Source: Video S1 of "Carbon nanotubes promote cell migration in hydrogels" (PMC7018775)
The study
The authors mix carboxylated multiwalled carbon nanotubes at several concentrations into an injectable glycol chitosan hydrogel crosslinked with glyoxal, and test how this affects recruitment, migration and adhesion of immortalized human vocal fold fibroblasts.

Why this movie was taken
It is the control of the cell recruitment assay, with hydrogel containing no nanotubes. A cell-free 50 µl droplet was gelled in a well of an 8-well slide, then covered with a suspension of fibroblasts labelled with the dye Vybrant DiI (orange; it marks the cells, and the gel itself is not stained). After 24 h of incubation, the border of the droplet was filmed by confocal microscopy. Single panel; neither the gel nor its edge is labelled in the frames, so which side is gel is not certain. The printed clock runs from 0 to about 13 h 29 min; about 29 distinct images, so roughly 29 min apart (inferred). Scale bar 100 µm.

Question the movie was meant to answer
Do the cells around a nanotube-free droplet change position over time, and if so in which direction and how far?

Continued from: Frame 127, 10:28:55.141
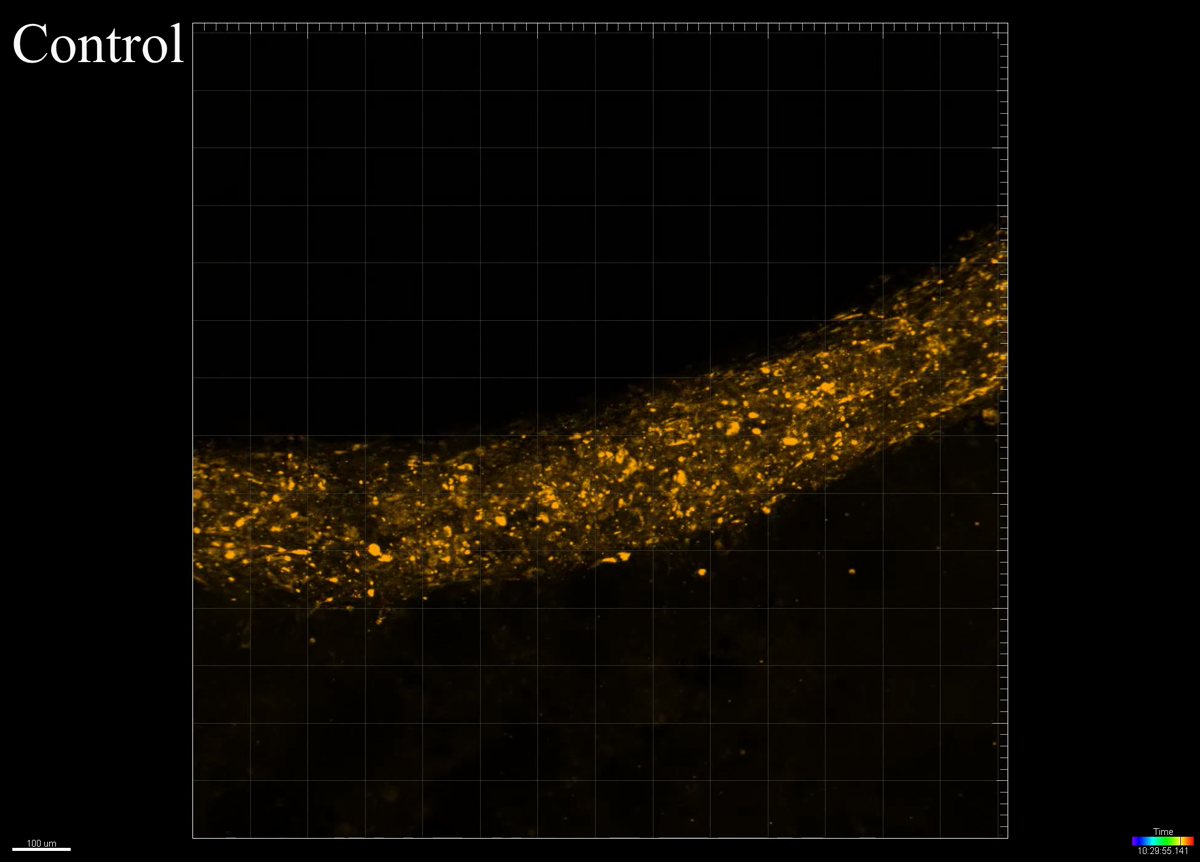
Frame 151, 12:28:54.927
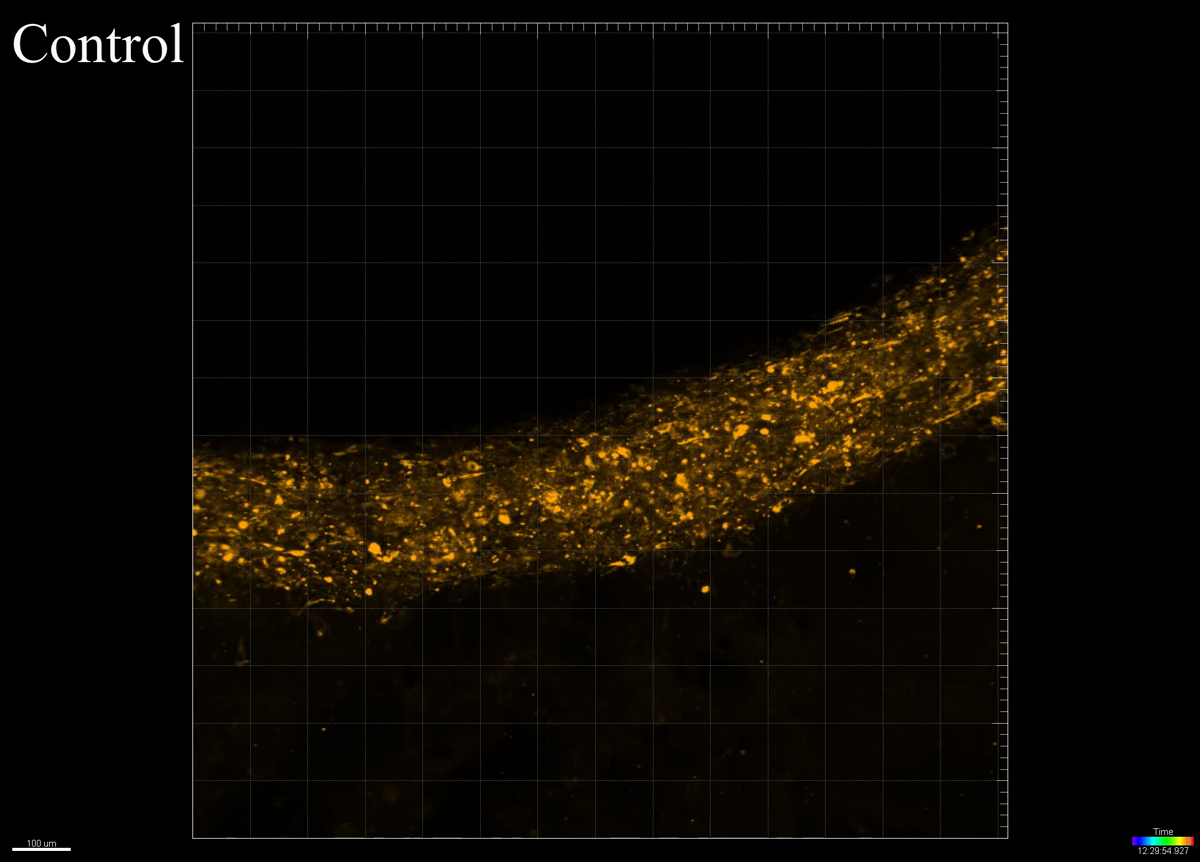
The fibroblasts in the steeper half keep spreading into the cleared zone and sliding along the band at once, while the flatter half has stopped advancing. Over two hours the inner edge moves outward roughly 10–20 µm through the middle and steeper half, at about its earlier pace, but stays level or slips back a few µm on the flatter side. Interior clusters of the steeper half glide about 15–25 µm toward the steep end, and a small group on the free edge travels a similar distance parallel to that edge. The outer border and the large flatter-side cluster stay put. Activity is therefore confined to one half of a cohesive layer, with cells pulling on neighbours or crawling along their aligned axis; a creeping gel surface remains possible, but would have to creep on that side only.

The bright isolated cell moves steadily away by about 30 µm, while the edge cluster behind it advances only some 12 µm. The widening gap favours independent crawling over the coupling I revived, with the distant cell still fixed. On the flatter side, one faint body moves farther into the cleared zone while another shifts back toward the band, so outlying cells probably lack a shared direction. No cells invade beyond the outer border.

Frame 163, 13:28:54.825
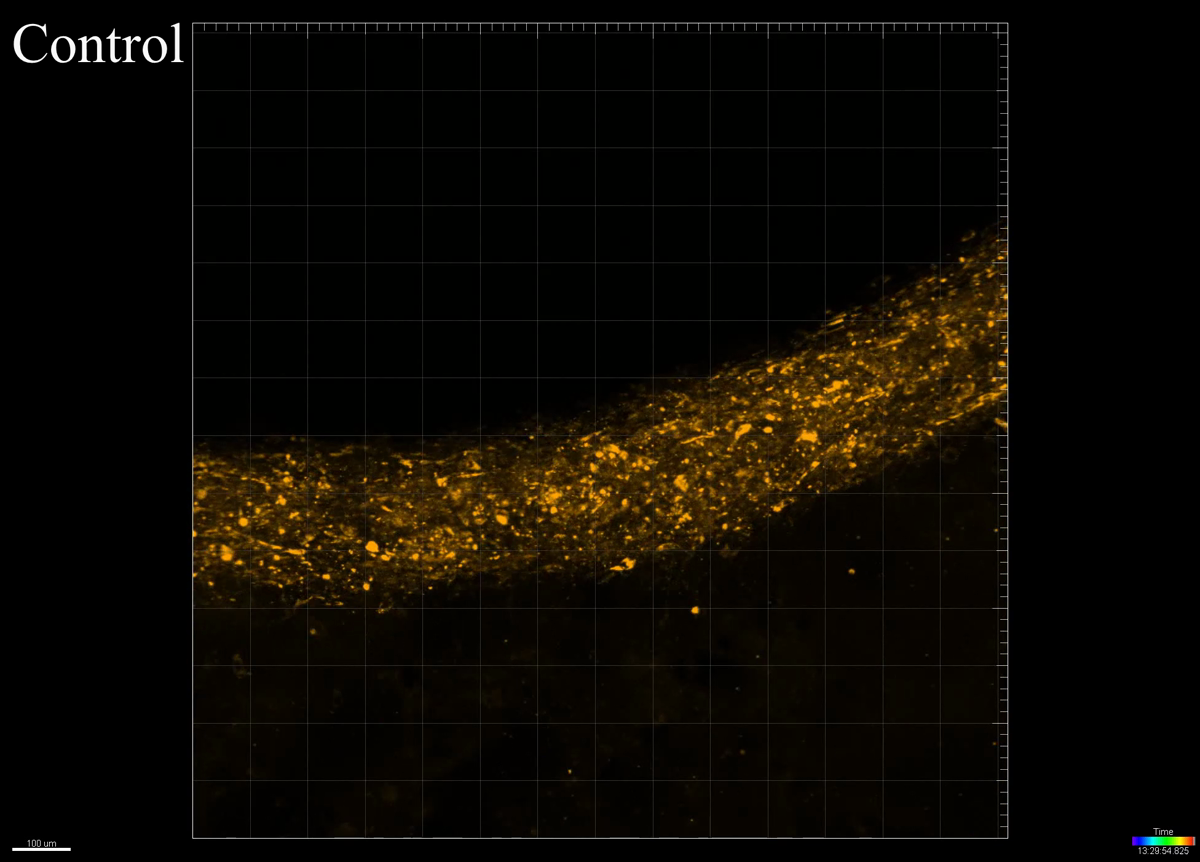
The fibroblasts end the recording as a cohesive, anchored band whose outward spreading has nearly stopped, while its steeper half still slides. Interior clusters there move about 4–9 µm farther toward the steep end within the hour, not far below their earlier hourly pace, so widening and sliding can run separately. The pointed edge cluster creeps outward about 6 µm, the steeper margin gains only a few µm, and cells at the flatter side's edge draw back roughly 7–15 µm, mainly in the second half hour. Outward spreading is therefore local and reversible, as expected if protrusion and actomyosin retraction compete.

The bright isolated cell moves about 40 µm farther from the band, covering more ground in the first half hour, while the distant cell stays fixed. Its pace and compact shape could mean rapid crawling with weak adhesion, but slow passive displacement of a loosely attached cell cannot be excluded.

Over the whole recording, labelled cells rearrange without visibly advancing across the outer border. Because the gel side is unknown, this cannot establish recruitment into the hydrogel or its absence.

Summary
Fibroblasts attach through integrins, hold neighbours through cell–cell contacts and pull with actomyosin, so anchorage and shared tension together shape the population. At 0:00 they form a dense field of clusters and elongated cells ending at an oblique border; rows of repeated cell images suggest the layer was already sliding. By about 0:29 they occupy only an aligned band roughly 200–230 µm wide beside that unchanged border. I read this as a peeling, retracting sheet. Labelled signal in the field falls by about a third, so some cell loss is possible, although repeated capture of moving cells would inflate the first image. The inner edge tightens slowly until about 2:29 and is reshaped unevenly by 4:29. It then spreads into the cleared zone, until about 10:29 on the flatter side and 12:29 on the steeper, while cells in the steeper half glide along the band. In the last hour spreading nearly stops and parts of the flatter edge draw back, but the glide goes on. DiI reports positions, so adhesion, tension and active crawling are inferred.

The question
Partly answered. The cells do change position. Comparing 0:29 with 13:29, the inner margin ends roughly 30–45 µm farther from the outer border along the middle and steeper half, and by a more variable 10–45 µm on the flatter side; from its tightest, near 4:29, it regains about 40–60 µm in the middle and steeper half. Clusters in the steeper half also slide tens of µm along the band. One bright isolated cell moves about 100 µm away from the band between 6:29 and 13:29. The outer border hardly moves and no labelled cells visibly cross it. The large change between 0:00 and 0:29 cannot be counted as migration. Because the gel side is unknown, movement toward or into the gel cannot be determined.

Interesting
First, the field clears abruptly between 0:00 and 0:29 while the outer border holds. The three wells with nanotubes do the same over the same interval, so gel composition is not the cause and something shared at the start of filming may have triggered it. Dense fibroblast layers elsewhere peel within 5–25 minutes after a disturbance, and still shrink when actin remodelling or Rho kinase is inhibited (PMC13274700). I have moderate confidence in peeling here; a focus change could add to it. Faster z-stacks begun before the slide is handled, with a labelled gel, would show it directly, and weakening cell–cell contacts should break the retraction.

Second, the band shears: border cells stay put while cells in the steeper half glide together at about 7 µm per hour from 6:29 onward, fastest in the band's interior. The motion is fairly certain; anchorage at the border with cohesive crawling is a moderate guess. Fluorescent beads in the gel would show whether the gel creeps, and blocking cadherin or integrin would test coupling.

Third, the free margin switches from tightening to spreading at about 4:29–6:29, with thin processes extending from it. Cells may have rebuilt adhesions or deposited fibronectin after the clearing. The switch is fairly certain, its cause is not. Live actin imaging and fibronectin staining would test this.

